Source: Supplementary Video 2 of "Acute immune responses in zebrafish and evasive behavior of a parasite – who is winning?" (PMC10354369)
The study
The authors infect zebrafish larvae with Ichthyophthirius multifiliis, a ciliated protozoan that causes white spot disease, and look at early innate immune responses and at the parasite in the living host. Free-swimming theronts enter the skin, gills or fins and settle under host cells in an interstitial space; there they become early trophonts, then feeding trophonts.

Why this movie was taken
It is live imaging to go with still images of the same parasite. It shows the head of a 5-day-old larva 5 h after infection, anaesthetised and embedded in low-melting agarose. The caption places one parasite on the ventral side of the fish. The stills are from a double transgenic larva (green neutrophils, red macrophages), but this movie is one greyscale panel without colour channels, probably white light (not stated). Frame interval, duration and scale are not given; many frames are duplicates. No clock or scale bar is visible in the first and last frames.

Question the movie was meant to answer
What does the parasite do, if anything, in the living larva at this stage of infection?

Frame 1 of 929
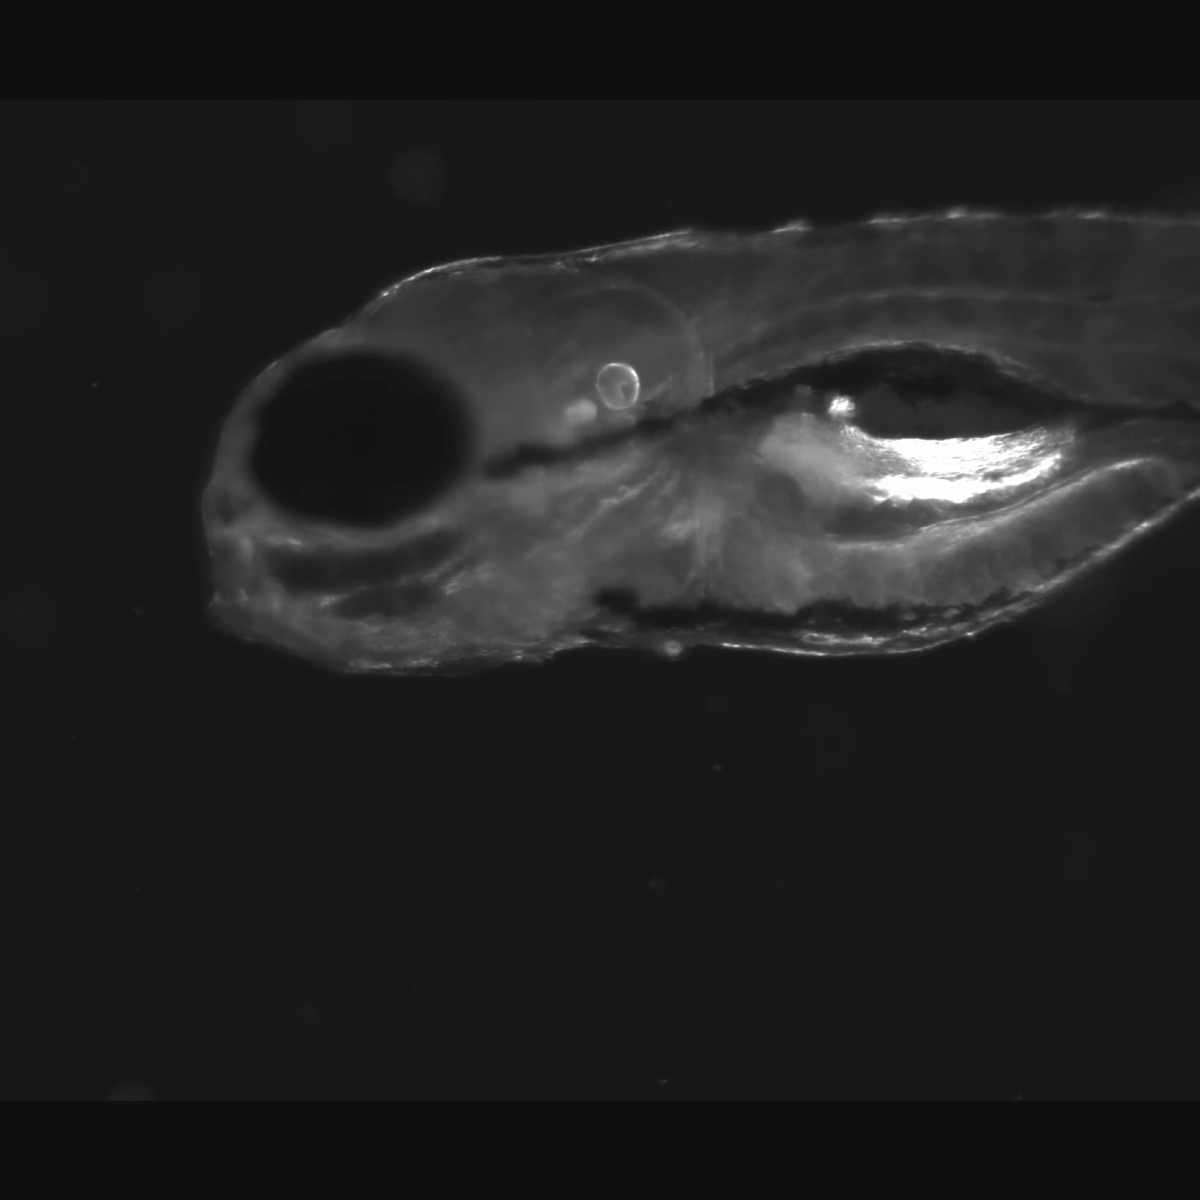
The system is a small ciliate inside a much larger living host: *Ichthyophthirius* lodged in the skin of a 5-day-old zebrafish larva. At this age the epidermis is only about two cells thick, so an invading theront has little tissue to cross. From other work, it settles in an interstitial space under host cells, keeps its cilia, and starts changing into a feeding trophont. Neutrophils and macrophages can respond, but this greyscale view cannot tell them apart. The movie asks whether the parasite at 5 h is quiescent or active, for example turning or moving within its pocket.

The larva looks grossly intact, with a smooth body outline, a pigmented eye and an ear containing an otolith. Contrast probably comes from scattered light: melanin in the eye and in melanophores over the swim bladder and belly absorbs it, while reflective tissue around the swim bladder, probably iridophores, returns it strongly. The gut and remaining yolk lie beneath.

A small rounded body bulges from the ventral skin at the front of the belly. It is roughly a tenth of the eye's width, so plausibly theront-sized, and is my candidate for the parasite, though a host cell or debris is possible. One frame cannot show activity, and heartbeat or gut contractions could also move this skin passively.

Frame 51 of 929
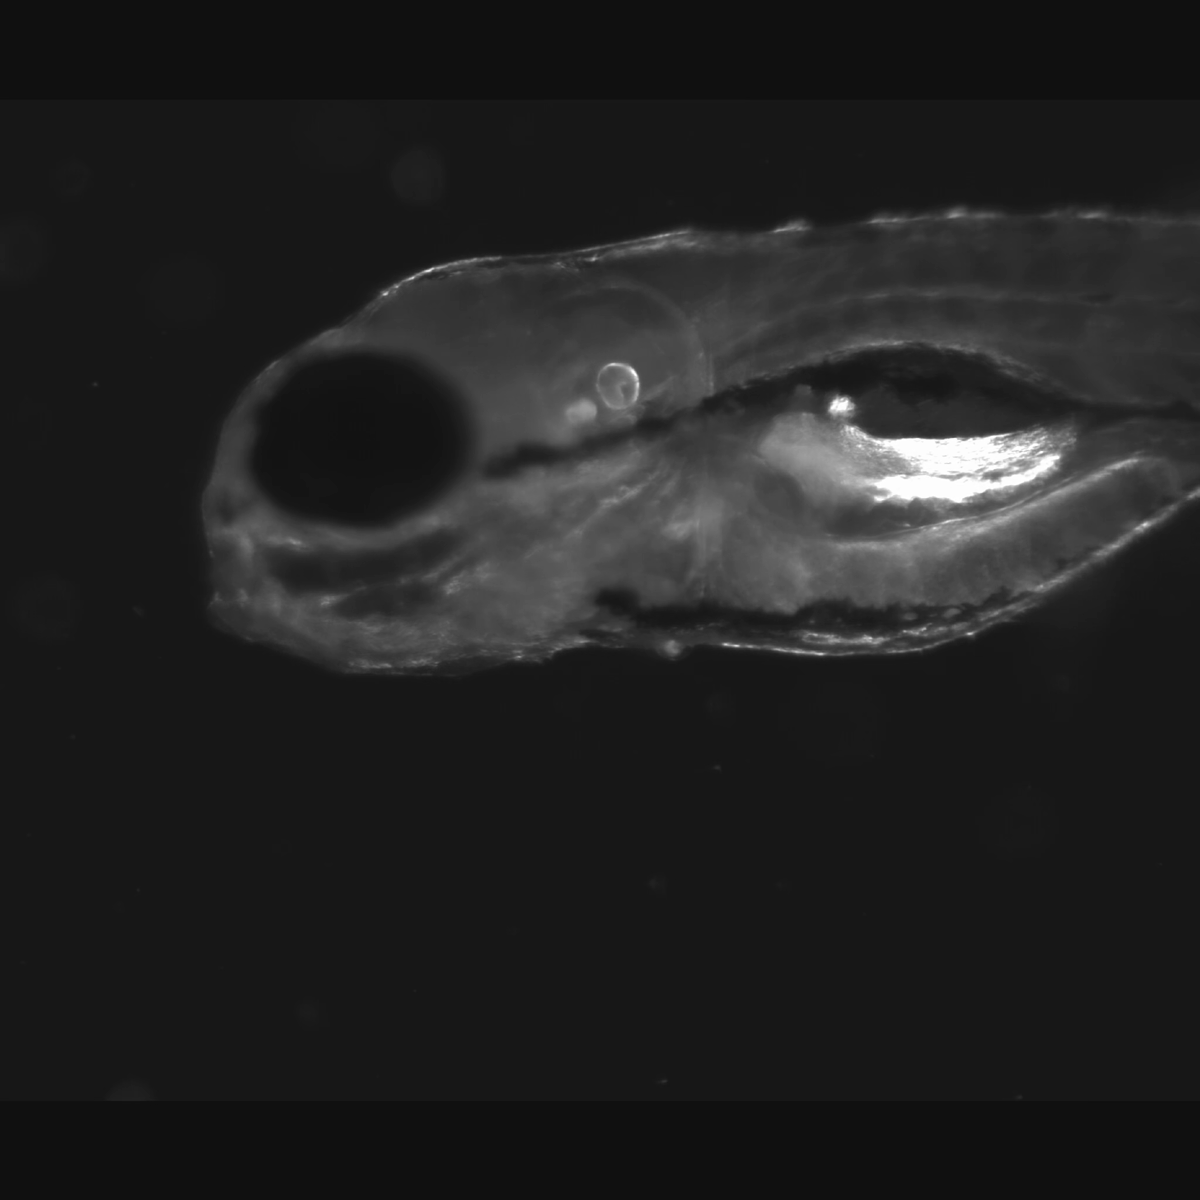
The parasite turns in place in the belly skin. Light and dark patches inside the rounded body move round together by about a quarter turn, its outer edge sweeping toward the head, while its centre and the skin beside it stay put. Turning without travel is what cilia beating against the walls of a pocket would produce, and neither a host cell nor attached debris should do it, so this candidate is very likely the parasite. In other fish the trophont rotates continuously in its epidermal enclosure (PMC7507210). The cilia themselves are not resolved.

The host is active too. Just above the parasite, behind the gills, the heart beats regularly, about every six frames as sampled, which is far too fast to explain the slow turning. Beneath the swim bladder, the bright upper border of the intestine thins and dips slightly toward the belly just behind the bladder's reflective lining. This fits gentle smooth-muscle activity, but not enough of it has passed to show a wave.

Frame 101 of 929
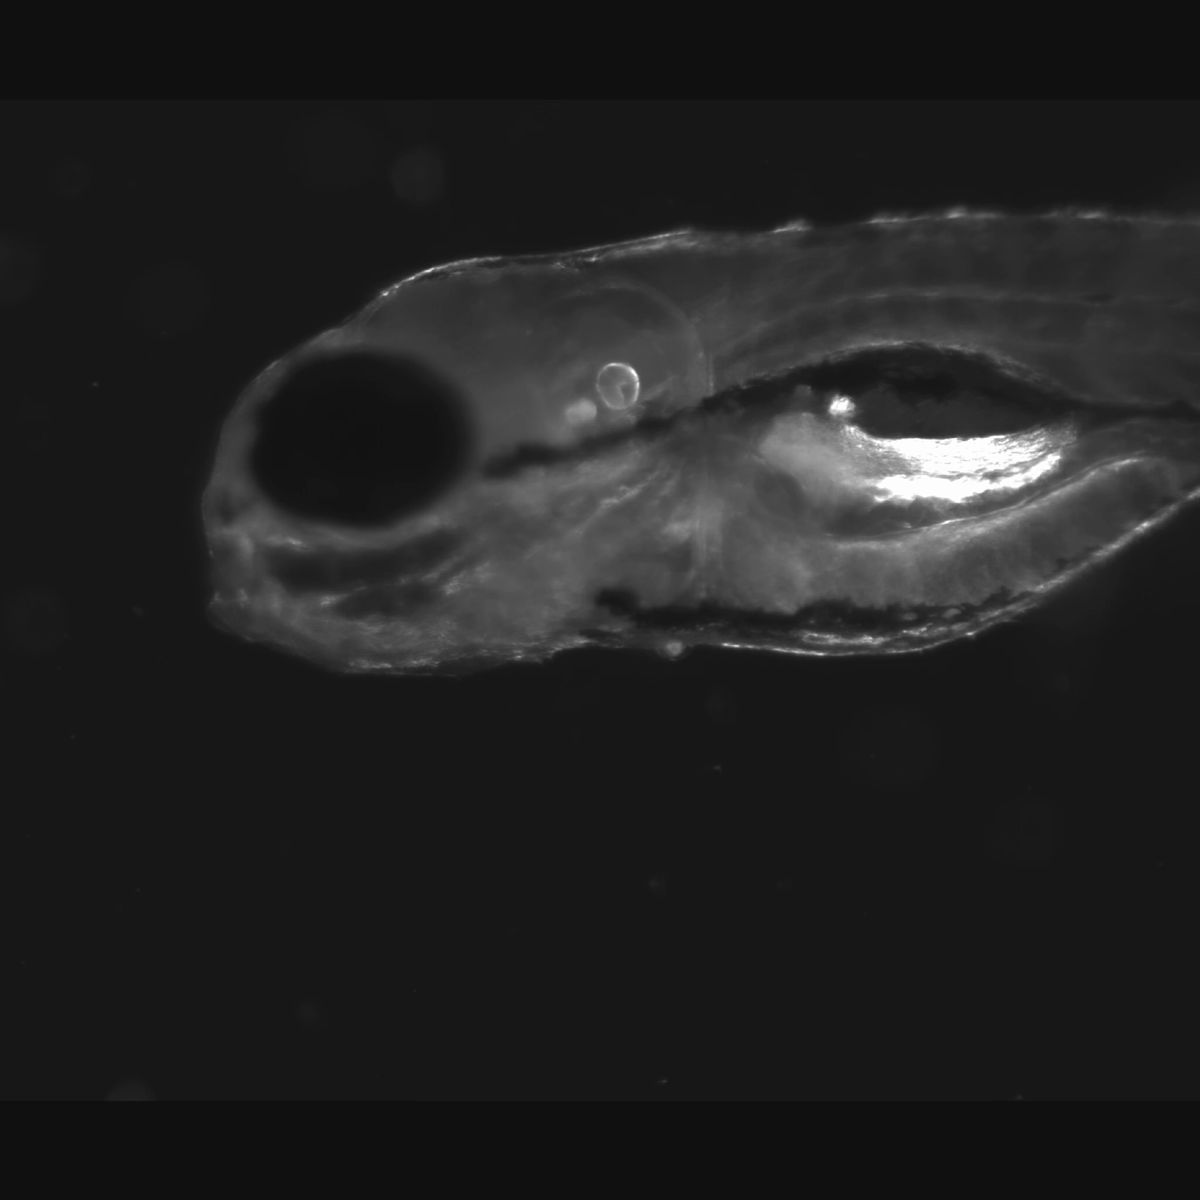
The parasite stops and reverses. Shortly after the last note, at about frame 60, its internal patches begin to circle the other way, and the cell turns back by about a quarter turn with its outer edge now sweeping toward the tail. A reversal is hard to explain by drift or by a steady push from outside, so it probably reflects a change in the cell's own ciliary beat, as ciliates can reverse their power stroke. The cell still does not leave its patch of skin.

In the gut, the dip in the intestine's upper border does not simply relax in place. It moves toward the head, to beneath the tailward end of the swim bladder's reflective lining, while the stretch behind it rises into a brighter, sharper arch. A dip passing along the wall fits a shallow contraction wave better than a focus change. The heart keeps beating beside the parasite, and the surrounding skin shows no swelling or breakdown.

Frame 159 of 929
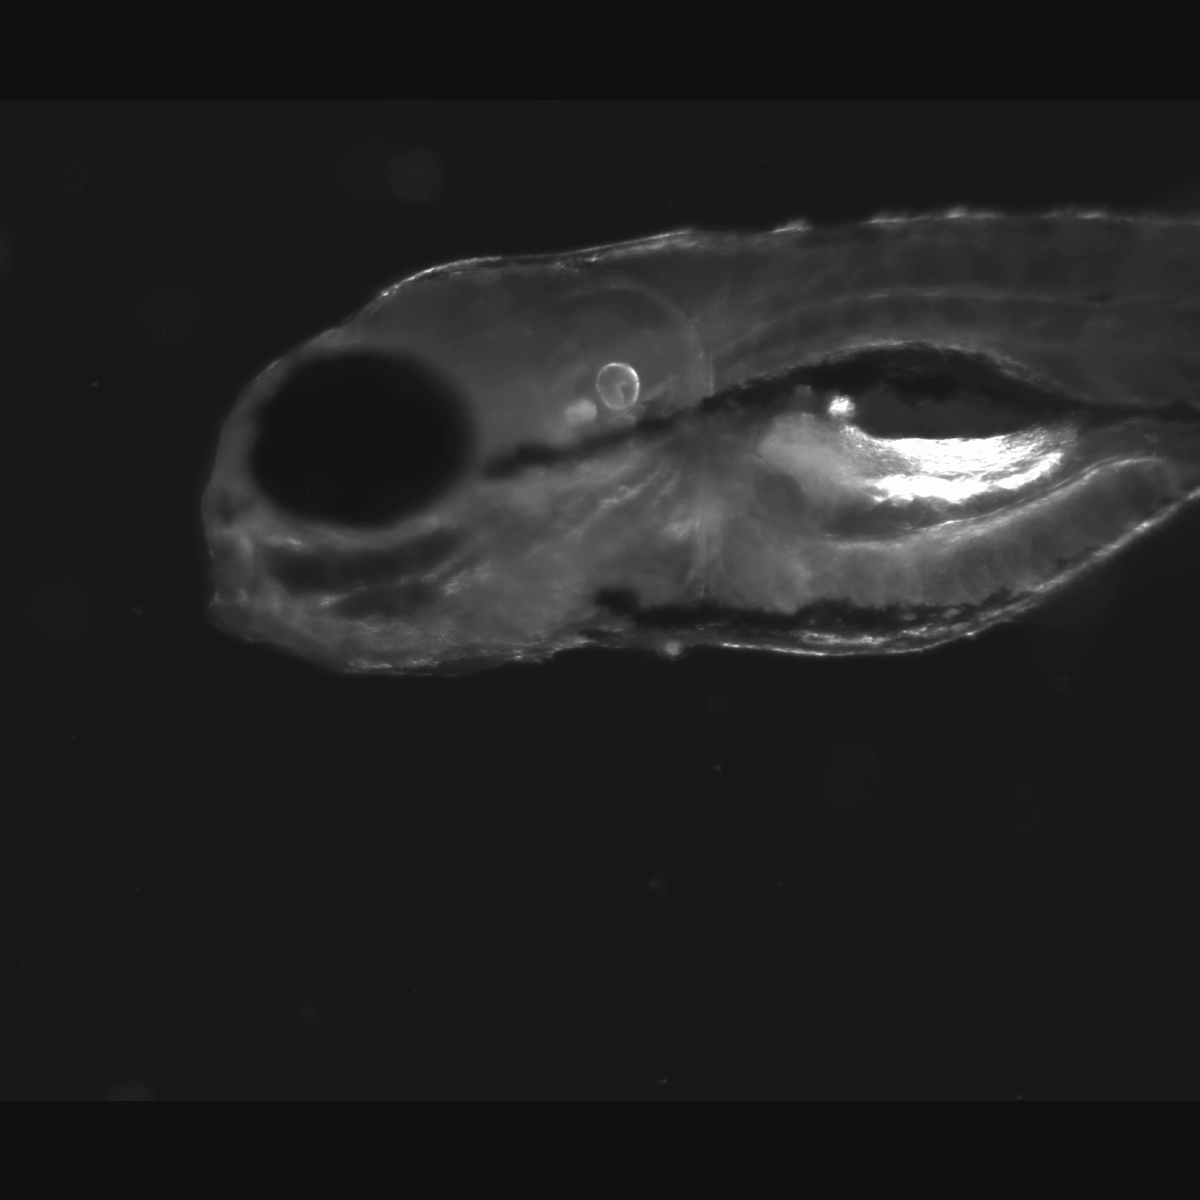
The parasite keeps turning with its outer edge sweeping toward the tail, and covers about half a turn over this stretch. Its patches pass round in order, so this is sustained rotation about an axis roughly facing us, not flicker. At times one side of the cell looks drawn out toward the tail and then rounds up again, as a slightly elongated cell would when it swings round. Its centre moves by less than a tenth of its own width, so the ciliate spends its effort turning inside the pocket rather than advancing through the epidermis.

The gut wave has moved further forward and now lies under the swim bladder's reflective lining. Behind it the tailward part of the intestine's upper border stays raised and runs flatter, reaching a little further toward the tail. The movement is toward the head, so it would not push contents toward the anus. Mixing in the front part of the gut is a more likely use.

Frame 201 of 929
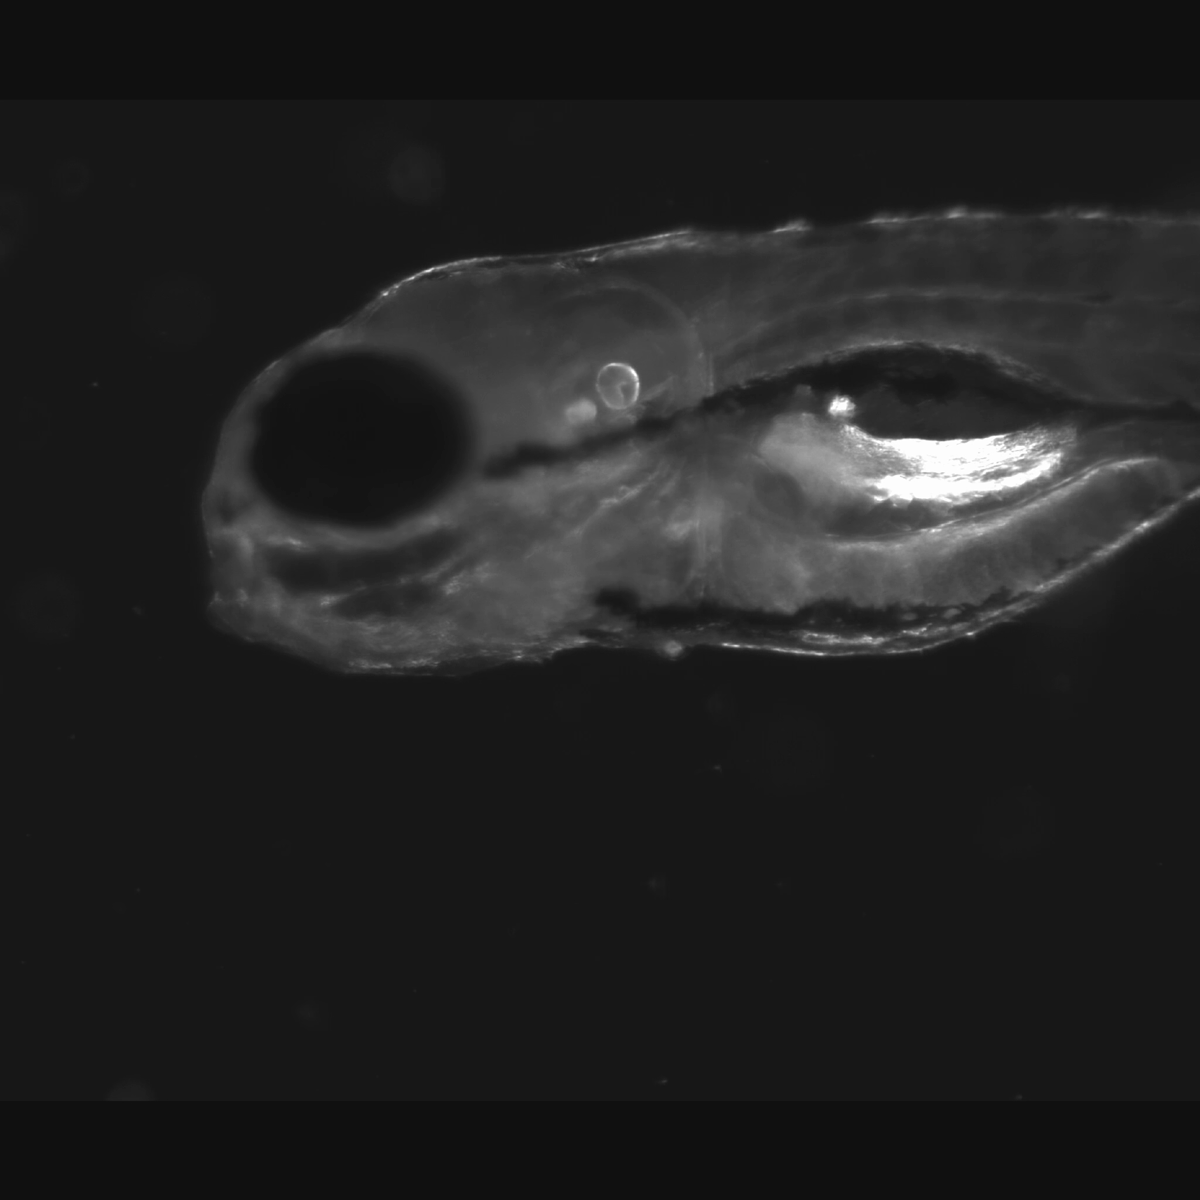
The parasite goes on turning in the same direction at first, by roughly an eighth to a quarter turn, and comes to a halt near the end of this interval. Its pattern becomes harder to match from moment to moment while it turns, so the cell may also be tipping out of the plane we see. It remains a compact body in the same skin, neither migrating nor visibly enlarging. Pauses of this kind fit a living cell that changes how its cilia beat.

The first gut wave reaches the front of the intestine's upper border, beneath the middle of the swim bladder, while the raised tailward crest just begins to fall. The dip has taken over a hundred frames to pass along this part of the gut. It is shallow, about a hundredth of the eye's width, and the lower wall does not visibly move with it, so a full narrowing of the gut is not shown.

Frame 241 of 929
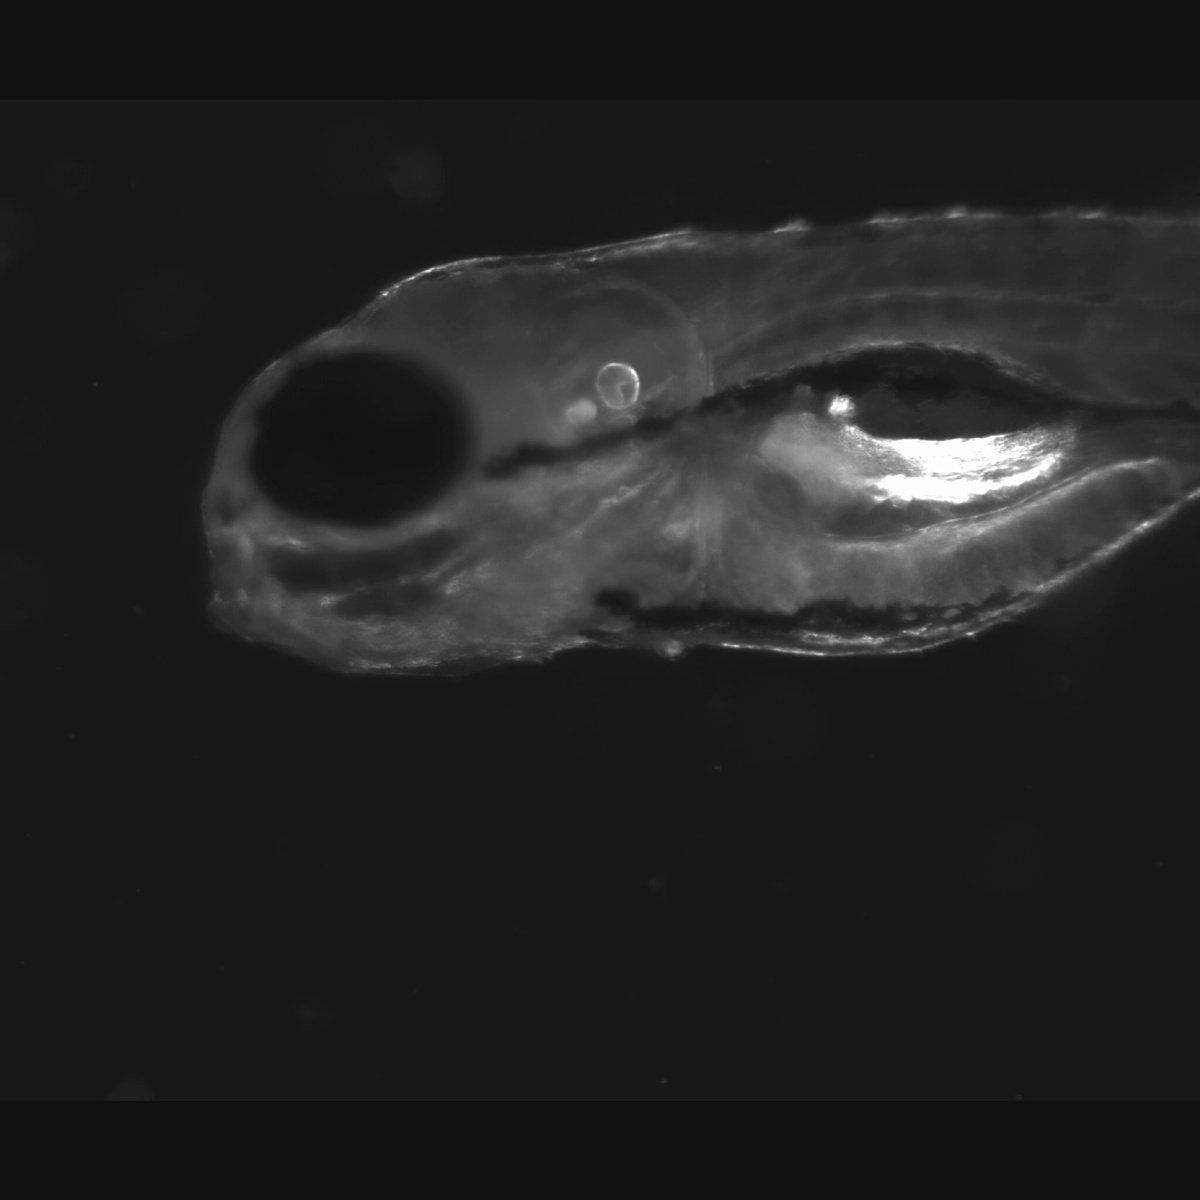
The parasite starts turning again after its pause, in the opposite direction. Its outer edge now sweeps toward the head, and the cell covers about an eighth of a turn at a slow pace. This is its second reversal, so the ciliate alternates between directions instead of spinning steadily. Skin and pocket stay in register throughout, which keeps the motion inside the cell's own outline.

A second wave begins in the gut. The tailward crest of the intestine's upper border dips toward the belly by about a hundredth of the eye's width, just as the first wave fades at the front end beneath the swim bladder. A second dip starting behind the first makes repeated waves of smooth-muscle activity more likely than a wall wandering through focus.

